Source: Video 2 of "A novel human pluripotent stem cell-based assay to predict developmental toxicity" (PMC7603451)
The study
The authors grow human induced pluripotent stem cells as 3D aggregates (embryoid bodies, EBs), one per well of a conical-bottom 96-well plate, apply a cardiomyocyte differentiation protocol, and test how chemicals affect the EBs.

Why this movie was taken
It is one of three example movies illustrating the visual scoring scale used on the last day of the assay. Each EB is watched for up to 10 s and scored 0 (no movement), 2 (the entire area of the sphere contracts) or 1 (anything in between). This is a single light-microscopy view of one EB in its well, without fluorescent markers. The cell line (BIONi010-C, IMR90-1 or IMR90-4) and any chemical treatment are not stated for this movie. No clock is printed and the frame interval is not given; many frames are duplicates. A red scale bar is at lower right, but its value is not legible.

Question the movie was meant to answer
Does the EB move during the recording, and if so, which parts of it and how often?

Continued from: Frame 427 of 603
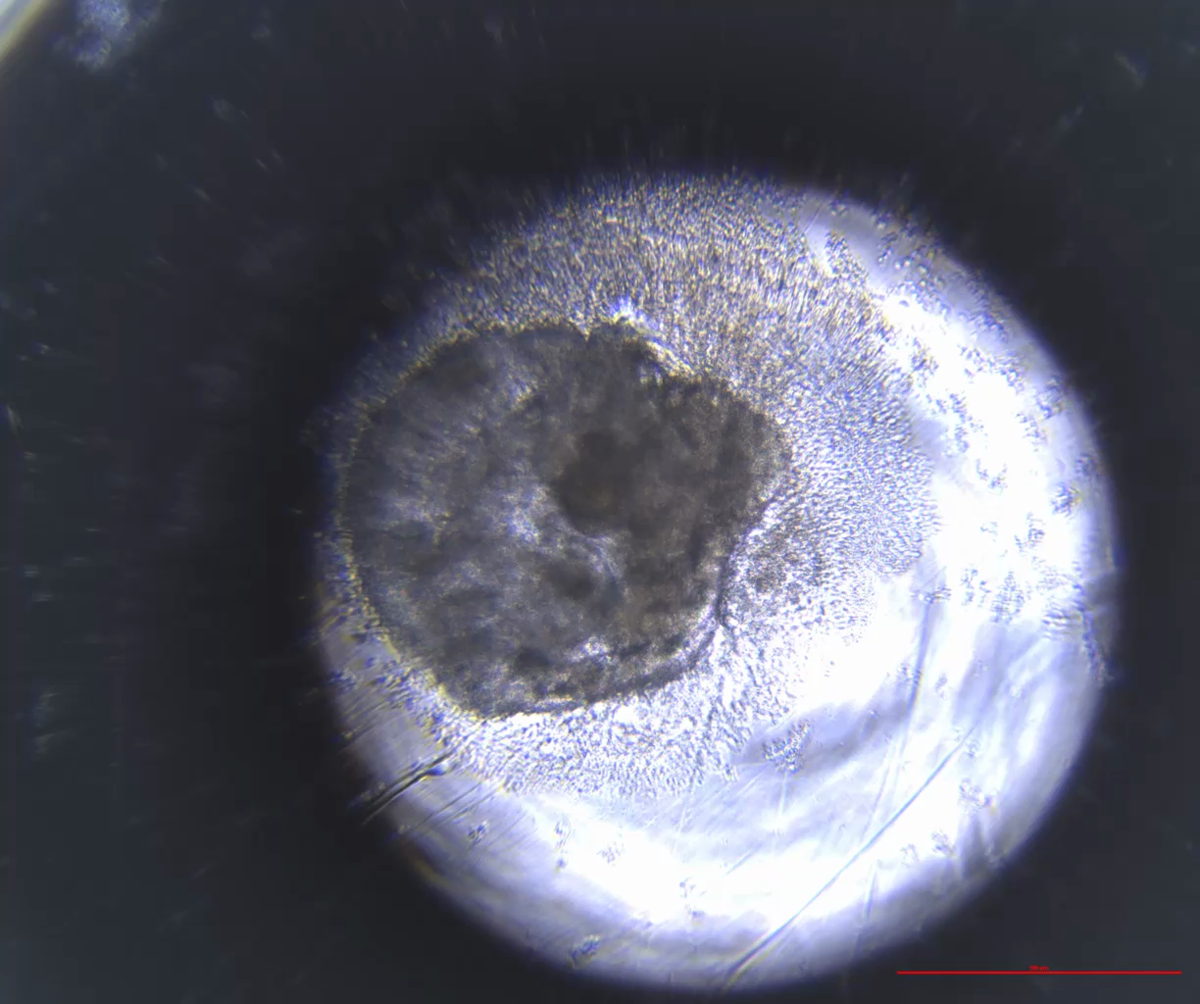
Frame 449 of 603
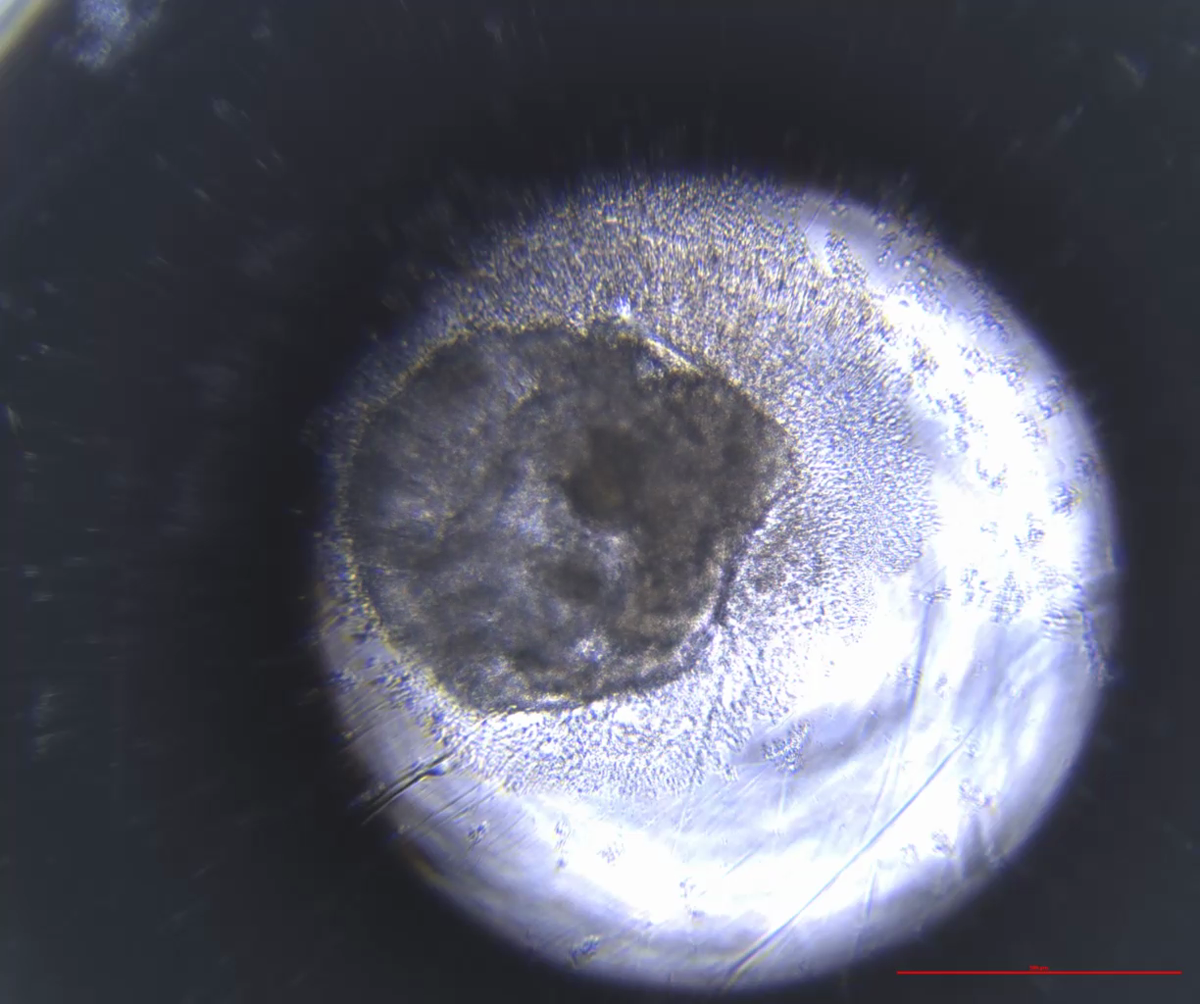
The embryoid body fires an eighth beat with its familiar deformation. It is at rest through frame 431. By frame 438 the lower rim is drawing in and the core and pale central tissue are shifting, and by frame 442 the shoulder is straight and angular, with its gap from the attached layer reopened. Core and lobe reach full extent near frames 445 to 447. At frame 449 they are still close to it, so cross-bridges are probably still engaged there, but the lower rim, which moved first, is already recoiling.

About 79 frames separate this onset from the seventh, within the 69 to 86 of the other longer intervals. The early beat was therefore followed by neither a sustained fast rhythm nor an unusually long pause. The opening run of three ended in the same way, with 74 frames before the next beat. The simplest guess is that early beats reset the pacemaker, or were themselves early pacemaker discharges, but the basic rhythm varies too much to decide.

Texture shifts across the far half, and its margin draws in slightly. Because nearly all of the body moves, the visible movement fits score 2 at least as well as 1.

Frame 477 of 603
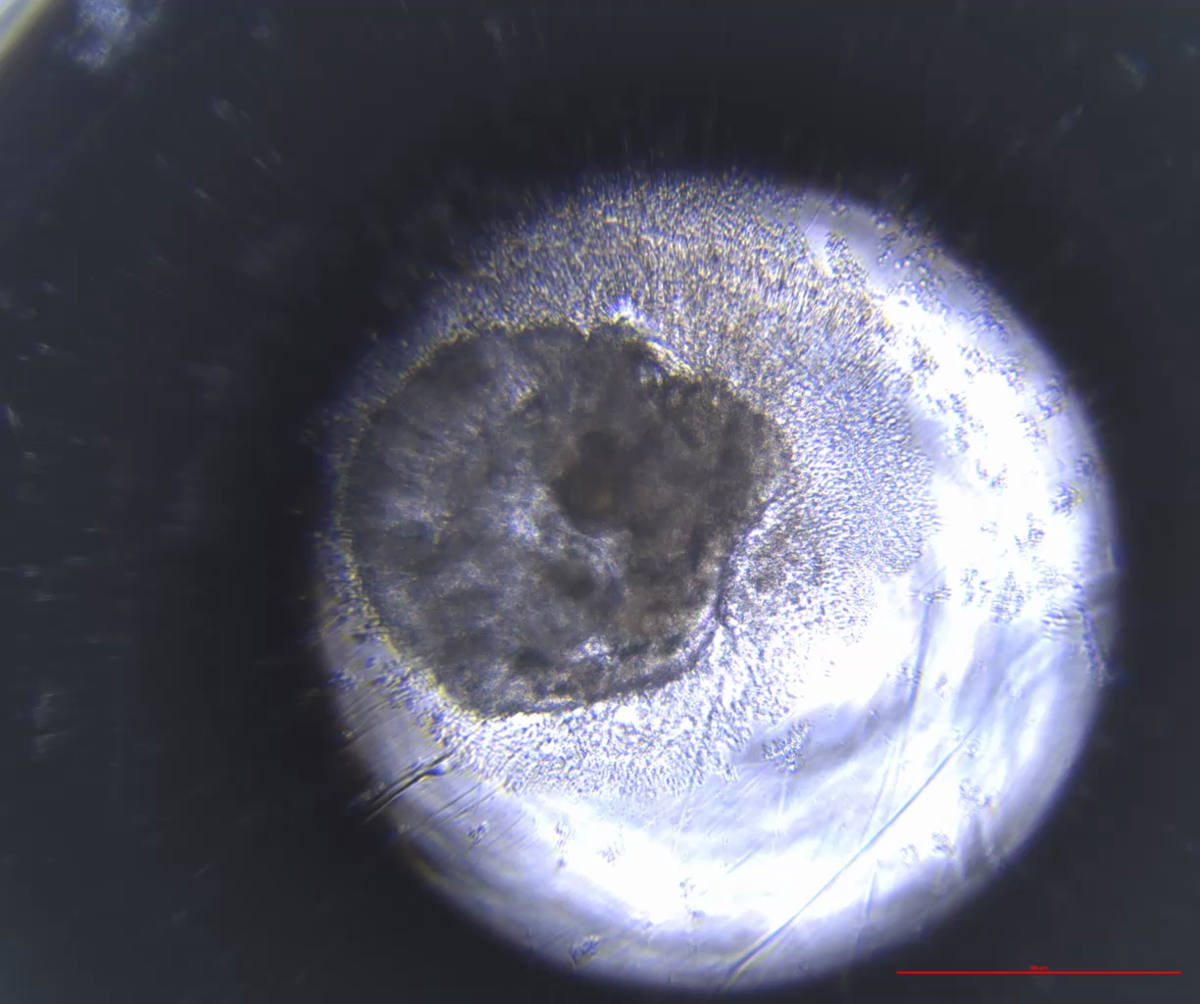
The embryoid body relaxes from its eighth beat in one uninterrupted recoil. The core is sliding back toward the interior by about frame 450 and has covered half of its return by 455, and the pale central tissue and lower rim regain most of their resting pattern by about frame 463. The shoulder then rounds off and its gap narrows more gradually through frame 477. This again fits cross-bridges releasing as cytosolic calcium falls, with slower creep of the passive tissue afterward.

No second shortening interrupts this recoil, although the window covers the 23 to 32 frames after onset at which the early second, third and seventh beats followed their predecessors. An early beat is therefore not coupled to every contraction. The fourth and fifth beats also had none, so closely spaced beats come in occasional episodes whose source remains unknown. The resting shape is regained as fully as before.

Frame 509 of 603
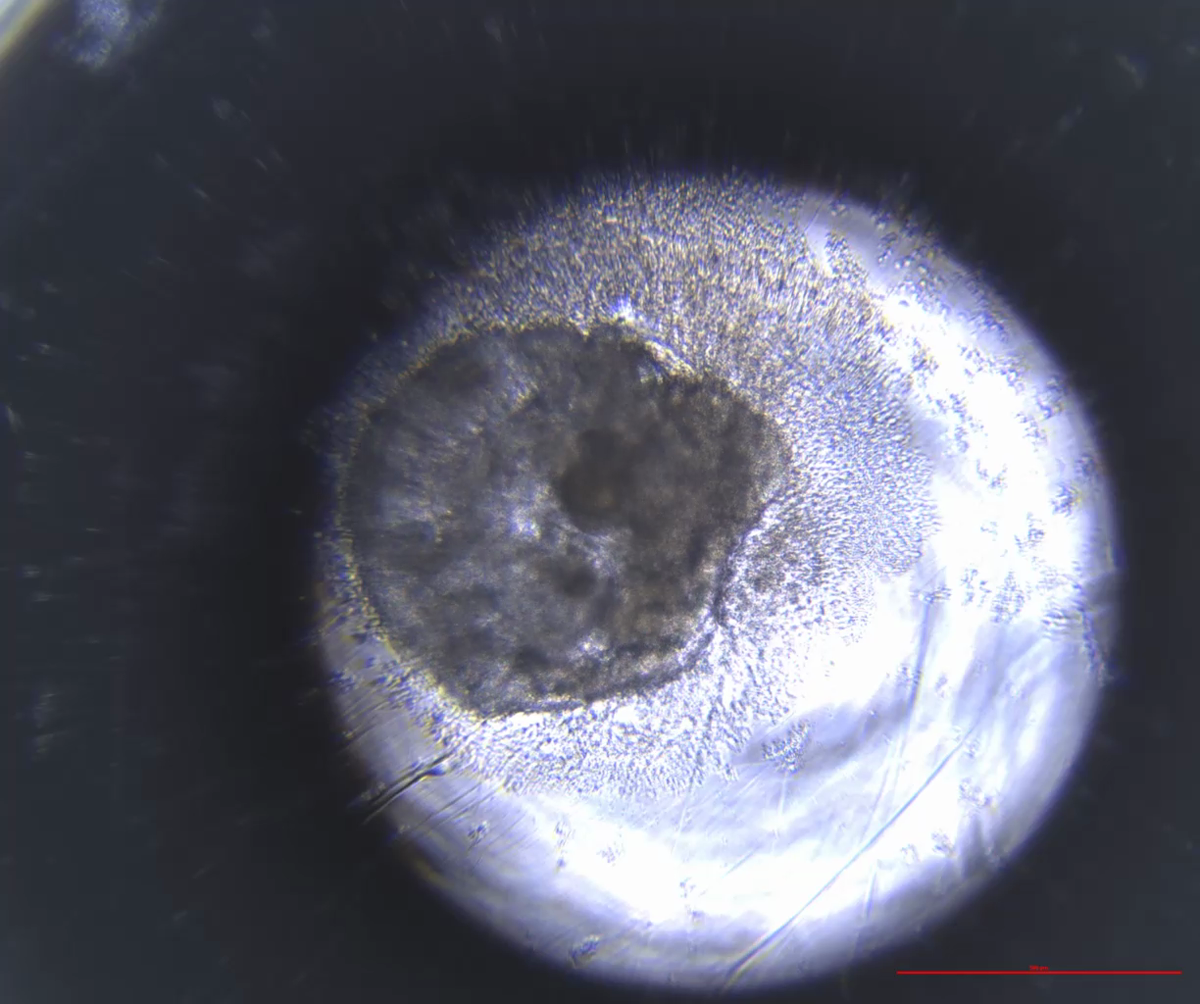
The embryoid body rests and then starts a ninth beat. The dense-core lobe and pale central tissue hold their diastolic pattern through frame 504. By frame 509 the lower rim has covered more than half of its inward movement and the far half has shifted toward the middle, while the core has moved only about a tenth of its way, and the outer shoulder is still rounded with its gap barely open. Calcium release has probably just engaged the cross-bridges, so this is early shortening before the full angular shape.

The same order, lower rim and far half first, core next and lobe tip last, appeared in the earlier beats that started from rest. Activation may begin near the lower rim and spread toward the lobe, or the softer tissue may simply yield before the heavier, attached lobe; movement alone cannot locate the pacemaker. If the far half were only being dragged by the lobe, it should not move before the core does, so it probably contains muscle of its own.

About 72 frames separate this onset from the eighth, close to the interval before it, so the slower rhythm has persisted after the early seventh beat.

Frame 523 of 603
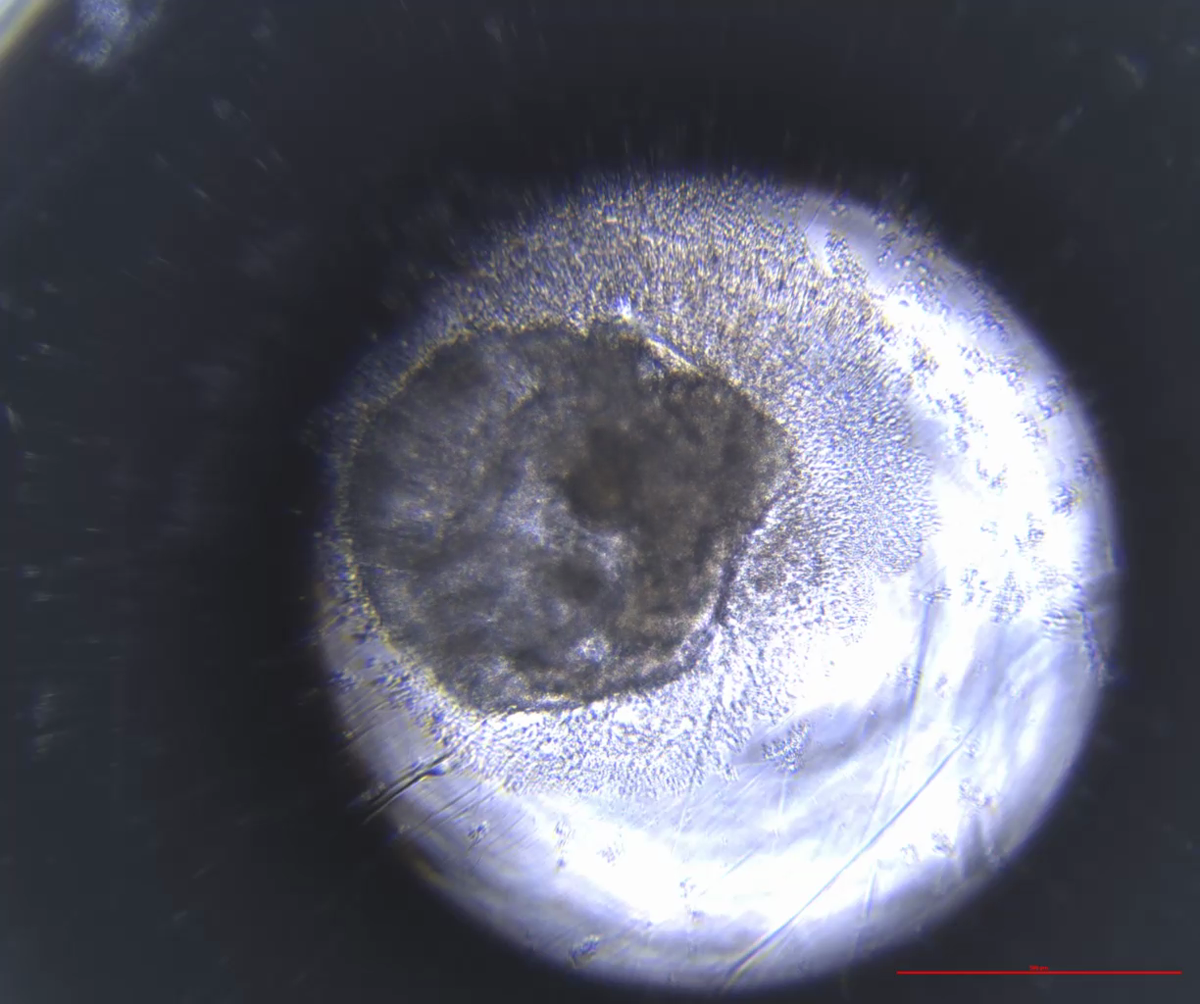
The embryoid body carries its ninth beat to full shortening and is just starting to release it. By about frame 514 the lobe's shoulder is straight and angular and the pale gap beside the attached layer has opened, while the core has shifted toward the lobe's tip and the bright spot beside it has blurred into stretched tissue. Core and lobe reach full extent near frames 517 to 519. By frame 523 the shape is still angular, but the core has begun to slide back, so the plateau is brief and cross-bridges are probably starting to release.

The lower rim reaches its furthest point several frames before the lobe's tip. This fits a short conduction delay between them, or later yielding of the more firmly held edge. The shape at full extent matches earlier beats, giving no sign that contraction is weakening. The core-to-tip line is shortened and the lobe widened, as muscle of constant volume would do, while tissue on the far side of the core is stretched. Nearly the whole body is displaced, with the far margin least.

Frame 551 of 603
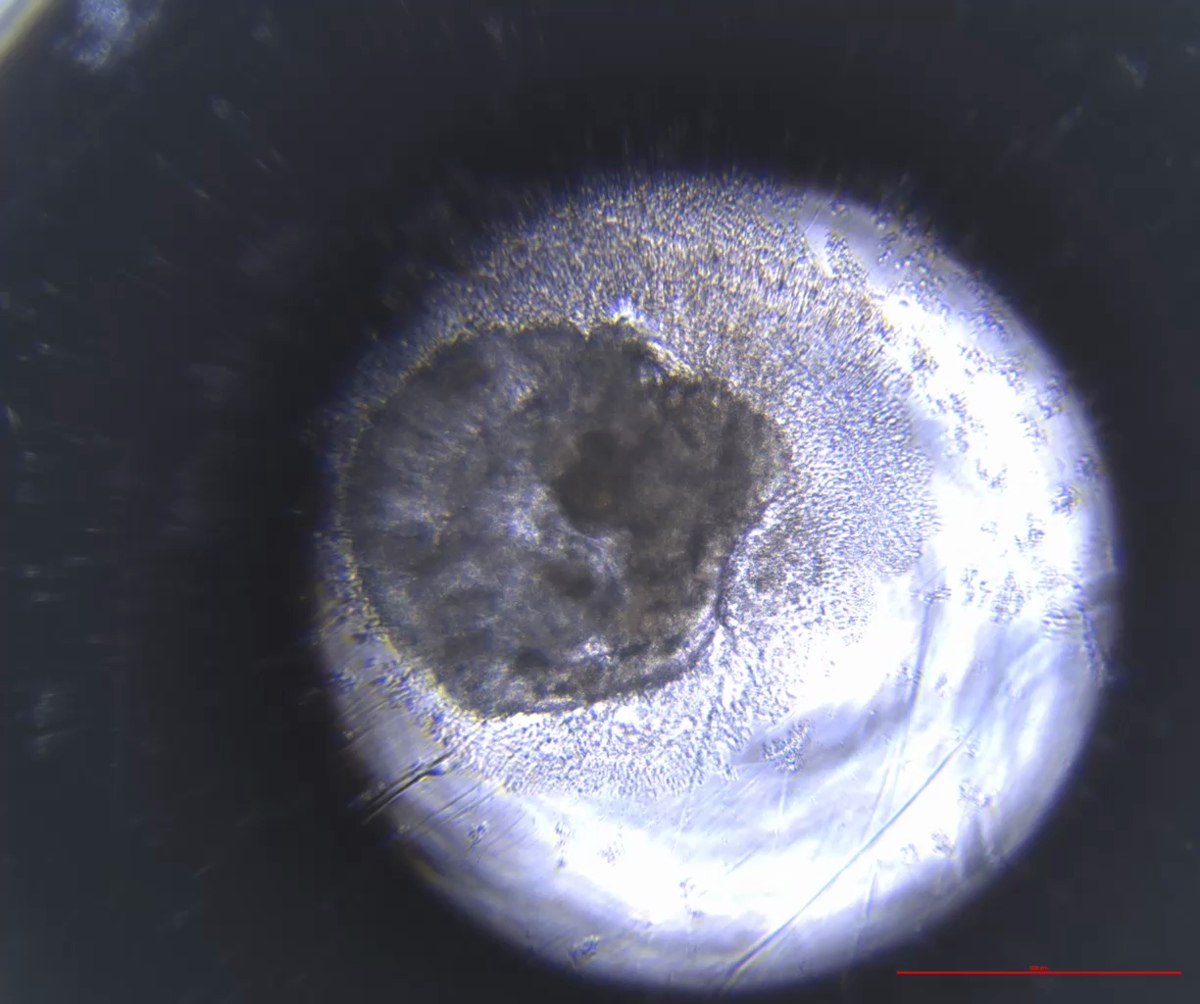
The embryoid body relaxes from its ninth beat and returns to diastole. By frame 528 the dense core has covered more than half of its return, and the pale tissue beside it regains its bright, streaked resting texture. The shoulder then rounds and its cleft narrows more gradually through about frame 542, after which little changes. Force probably falls quickly as calcium is cleared from the cardiomyocytes, leaving the slow remainder to viscous tissue and attachments.

The lobe recovers nearly its earlier resting form, so repeated beating has not produced visible residual shortening. No early contraction interrupts the recoil, so the closely spaced beats remain confined to the opening run of three and the pair formed by the sixth and seventh. About 42 frames have passed since the ninth onset, so a tenth beat is not yet due if the longer intervals of 69 to 86 frames persist.

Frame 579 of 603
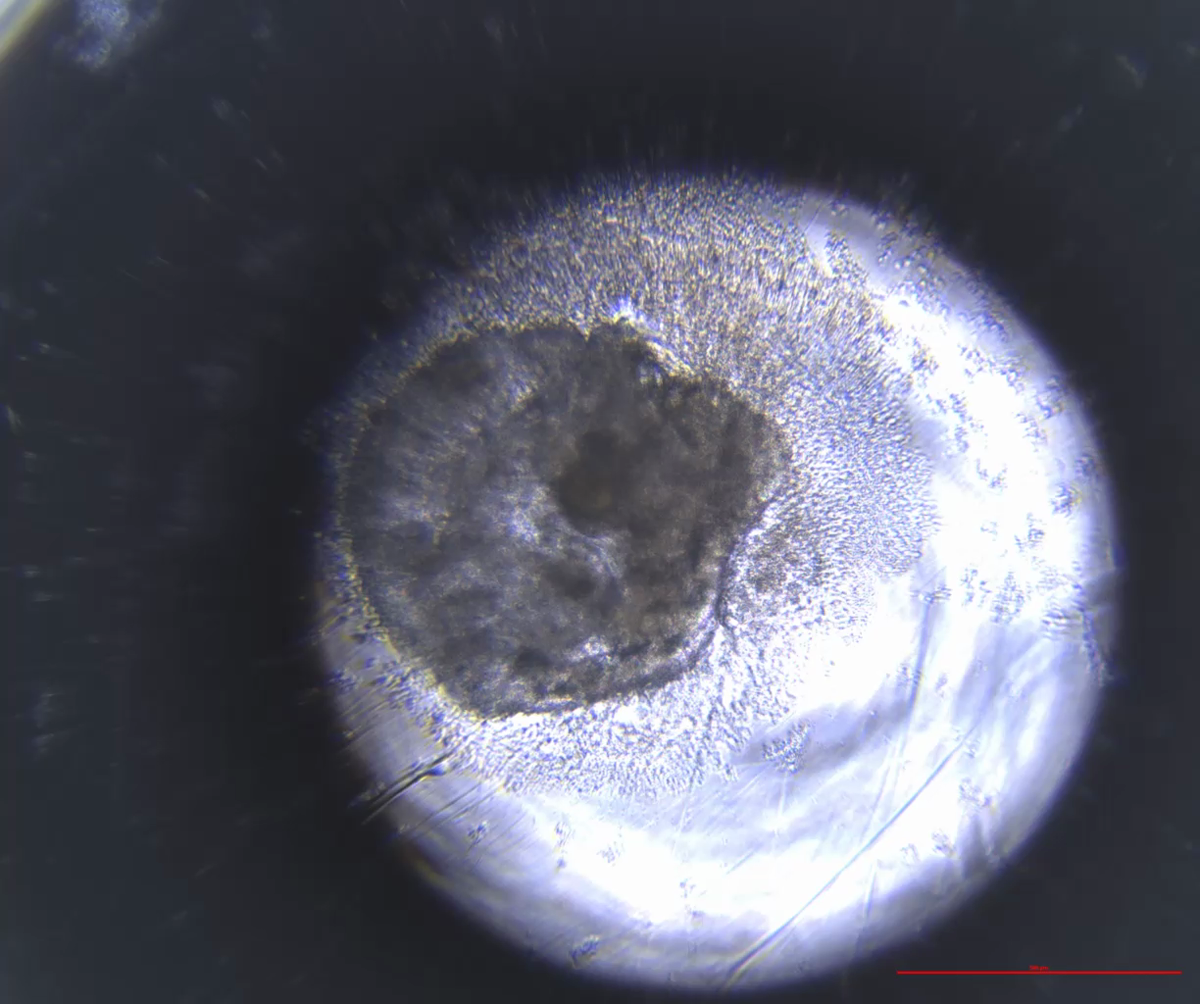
The embryoid body stays in diastole through this stretch, and no tenth beat begins. The dense-core lobe keeps its rounded shoulder and closed cleft, and the core and streaked pale tissue beside it shift no more than flicker. Every earlier beat displaced nearly the whole body for 20 frames or more, so a full contraction would have been seen. A weak local twitch could still be missed.

About 70 frames have passed since the ninth onset, so the pacemaker cells have just entered the 69 to 86 frame range of the longer intervals. The pause is still shorter than the 86 frames between the fourth and fifth beats, so it does not show slowing or arrest. The membrane is probably still drifting toward threshold. The stable resting shape shows no residual shortening.

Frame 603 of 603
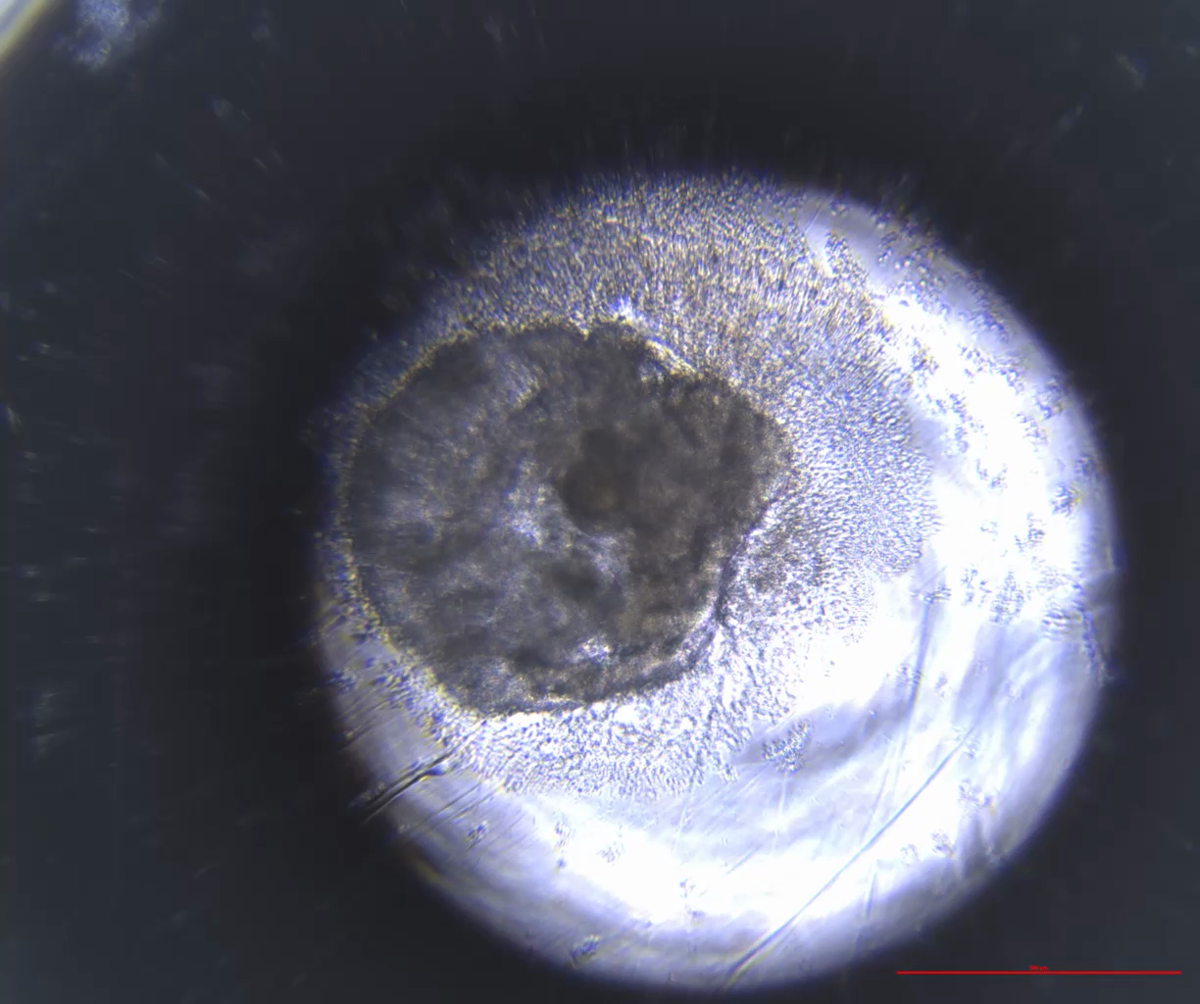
The embryoid body fires a tenth beat, so the pause at frame 579 was ordinary diastole. The core is still in place at frame 583, when the lower rim is already drawing in. By frame 587 the core and pale central tissue have shifted and the shoulder is straightening, and by frames 591 to 593 deformation is at its fullest. By frame 603 the pale tissue has regained some of its streaked texture, and core and shoulder have covered about two thirds of their return, so the recording ends in mid-relaxation as calcium is presumably being cleared.

About 75 frames separate this onset from the ninth, so the slower rhythm persists. The count is ten beats: seven of them after the long opening pause or after intervals of 69 to 86 frames, and three early ones after 23 to 32.

Overall, the same coupled tissue, probably cardiomyocytes, beat repeatedly to the same extent with no visible fatigue. About 97% of the imaged body shifts in each beat, the far margin least. By visible movement that fits score 2 better than 1, although the far half ends each beat stretched, so pulling and active shortening there cannot be fully separated.

